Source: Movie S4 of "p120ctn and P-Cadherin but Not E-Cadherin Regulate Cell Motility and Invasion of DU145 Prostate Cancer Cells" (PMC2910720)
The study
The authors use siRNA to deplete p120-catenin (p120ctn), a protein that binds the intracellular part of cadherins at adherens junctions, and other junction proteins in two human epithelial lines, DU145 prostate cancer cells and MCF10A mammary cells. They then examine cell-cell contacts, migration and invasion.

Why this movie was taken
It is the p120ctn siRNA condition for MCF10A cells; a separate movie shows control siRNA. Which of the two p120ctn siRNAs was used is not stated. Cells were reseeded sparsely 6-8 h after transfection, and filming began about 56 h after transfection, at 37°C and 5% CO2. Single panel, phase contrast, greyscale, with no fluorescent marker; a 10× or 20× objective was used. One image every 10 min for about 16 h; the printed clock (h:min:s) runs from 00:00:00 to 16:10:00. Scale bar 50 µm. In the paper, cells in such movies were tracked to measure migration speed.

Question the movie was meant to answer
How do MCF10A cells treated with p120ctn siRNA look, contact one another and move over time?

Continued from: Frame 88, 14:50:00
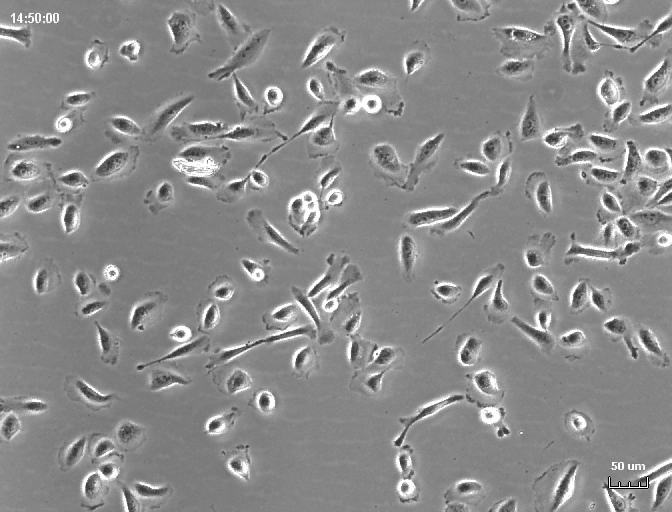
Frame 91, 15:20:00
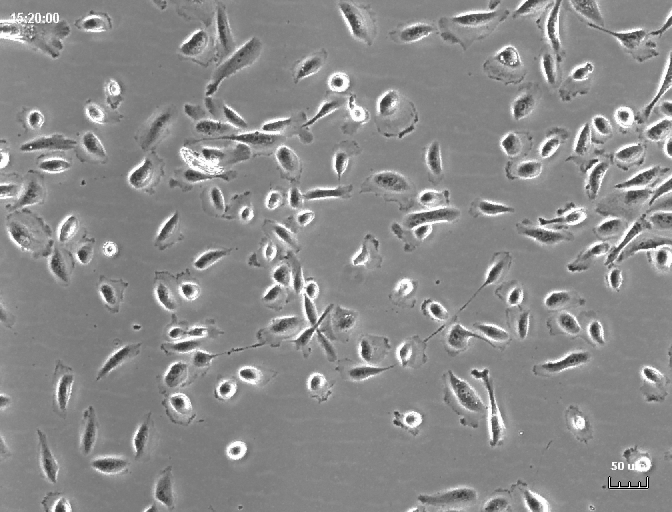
The cells again show that a thread can either snap at once or hold for a long time. The knotted thread joining the probable late-separating pair is intact at 15:00 but broken by 15:10, through abscission or rupture, and the upper cell draws in its remaining tail. By contrast, the sister that kept her half-thread holds its tip in place for another 30 minutes while her body creeps forward, reaching about 165 µm: a persistent substrate anchor.

Polarity is just as reversible. In the lower open area, a 100-µm spindle compacts by 15:10 and is nearly round by 15:20, while its rounded neighbour stretches into a spindle about as long.

Division continues: one sphere becomes a doublet by 15:10, its daughters flattening in contact by 15:20. A compact, bright cluster, probably recently divided cells, opens by 15:00 into cells that spread separately. In the left group, spindles meet or cross at one point, yet no sheet forms.

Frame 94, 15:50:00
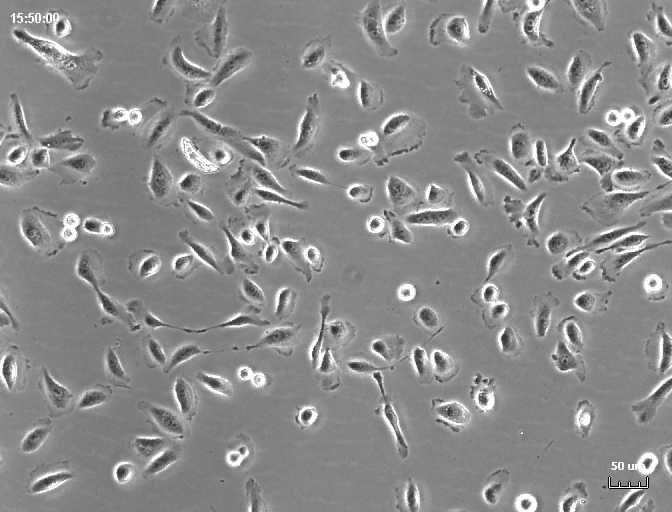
The cells repeat the sister-separation sequence, this time visible step by step. Two flattening cells that touch in the left group at 15:20, the daughters of the doublet seen at 15:10, put lamellae out at opposite ends by 15:30. They then crawl apart, stretching from about 65 to 170 µm overall by 15:50, when only a thin thread links the bodies. This fits oppositely polarised daughters completing cytokinesis by traction, although a yielding cadherin contact could look similar.

The half-thread kept by the earlier sister finally fails: it thins to a faint line through 15:40, and by 15:50 her body has compacted around a short tail. The dark end of the thread stays exactly where it was anchored, so the tail probably snapped, leaving a piece behind. A fine strand in line with that piece also reaches toward what is probably the other sister, so some of the old bridge may never have been cleared.

Below the groups, a rounded cell extends to about 110 µm while a nearby spindle branches, then collapses into a bright, lobed body. Several spheres, including one in the right-hand crowd, are doublets by 15:50. Proliferation continues, still without a cohesive island.

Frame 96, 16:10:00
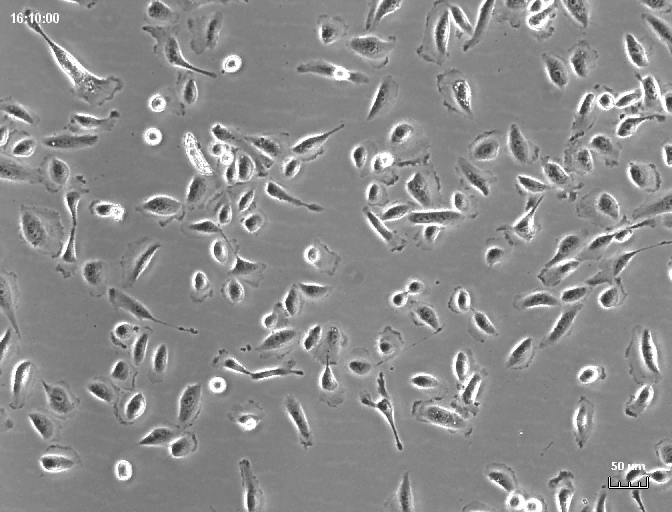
The cells end the movie still dividing and pulling apart within minutes of cytokinesis. The doublet beside the broad, flat cell at the left becomes a dumbbell by 16:00 and two end-to-end spindles spanning about 120 µm by 16:10; another doublet, below the left group, does much the same. Their narrow necks again suit late division bridges stretched by oppositely polarised sisters.

Both older threads in the left group part by 16:00. One cell keeps her half, its tip fixed near the former midpoint, while her partner draws hers in, so severed bridges can leave substrate-anchored tails. At least three spheres cleave, and the lobed body below the groups respreads, so it had contracted rather than died.

Across 16 hours, contacts form and sometimes last, but no smooth-edged island consolidates despite rising crowding. In the control-siRNA movie, cells at similar coverage stay joined in flatter, net-like groups and leave their places more slowly, which fits reduced cadherin stability after p120ctn siRNA. Long threads and held tails occur in that control too, so they are not signs of p120ctn loss.

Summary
MCF10A cells normally hold together when cadherins on neighbouring cells bind and, through catenins, grip actin. p120ctn is known to keep cadherin at the surface and to tune Rho GTPases, so its loss could weaken contacts and alter contractility; neither protein is visible here. Through 16 hours the cells stay largely individual migrants. They push out lamellae, stretch, release or snap their tails, and repolarise within tens of minutes. Groups form and dissolve: a central crowd persists to about 06:00 and opens by 07:20, and new loose groups gather by 08:00 and 11:00. Some contacts last: a flat cell divides in place at 06:00-06:10, and its daughters stay close to each other and to another large flat cell until about 11:00. Division continues throughout, crowding the field. Sisters sometimes spread in contact, but many crawl apart at once (03:10-04:00) or on long threads (12:00-12:50, 13:20-14:30, 15:20-16:00). Traction also breaks cells' own anchored ends (11:40). At 16:10 the cells are crowded in places yet form no smooth-edged island.

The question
Treated cells are mostly separate, often polarised or spindle-shaped, highly motile, and touch mainly through lamellae and tips. Contacts form readily but seldom consolidate, as the groups scattering at 03:50-04:00 and 06:20-06:40 show; longer-lived neighbours show that adhesion is limited rather than absent. The control-siRNA movie differs in the expected direction. There, cells sit in flatter, net-like groups that stay joined; at similar coverage the connected groups are roughly three to six times larger. Treated cells also leave their places sooner: the correlation between cell-covered areas 30 minutes apart averages about 0.30, against 0.44 in the control. This fits weaker contacts after p120ctn siRNA. It is one field per condition, the control field was already fuller and more clustered at the start, knockdown is not visible, and one siRNA could act off target. Individual speeds still need tracking, corrected for whole-field jumps of 60-80 µm (00:00-00:10, 08:20-08:40, 14:30-14:50).

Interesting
First, sisters often stay joined by a thread for an hour or more (13:20-14:30, with a central knot at 14:20). I am fairly confident these are division bridges, but not that p120ctn matters: a control pair shows a similar thread with a central knot for about an hour. In HeLa cells, tension from daughters moving apart delays abscission (PMC9730121), so motility may be enough; yet p120 loss disturbs RhoA and cytokinesis in other cell lines (PMC5192218). Midbody and tubulin markers, with abscission timed in control and siRNA-resistant rescue cells, would test it.

Second, cells leave pieces behind: a detached end lengthens to about 50 µm at 11:50, then compacts and moves about 30 µm by 12:20, and a tail seems to snap at 15:40-15:50. Strong contraction against firm anchorage could explain the severing. Severing is likely, its cause a guess; imaging paxillin and actin while mildly inhibiting myosin or ROCK would test it.

Third, tail release varies from about ten minutes to more than an hour (fan-shaped cell, 10:20-11:40). A control cell also holds a tail for over an hour, so slow release is not specific to the siRNA. Its source is unknown; filming tail lifetimes in both conditions, then staining the same cells for p120ctn and focal adhesions, would separate knockdown from adhesion turnover.

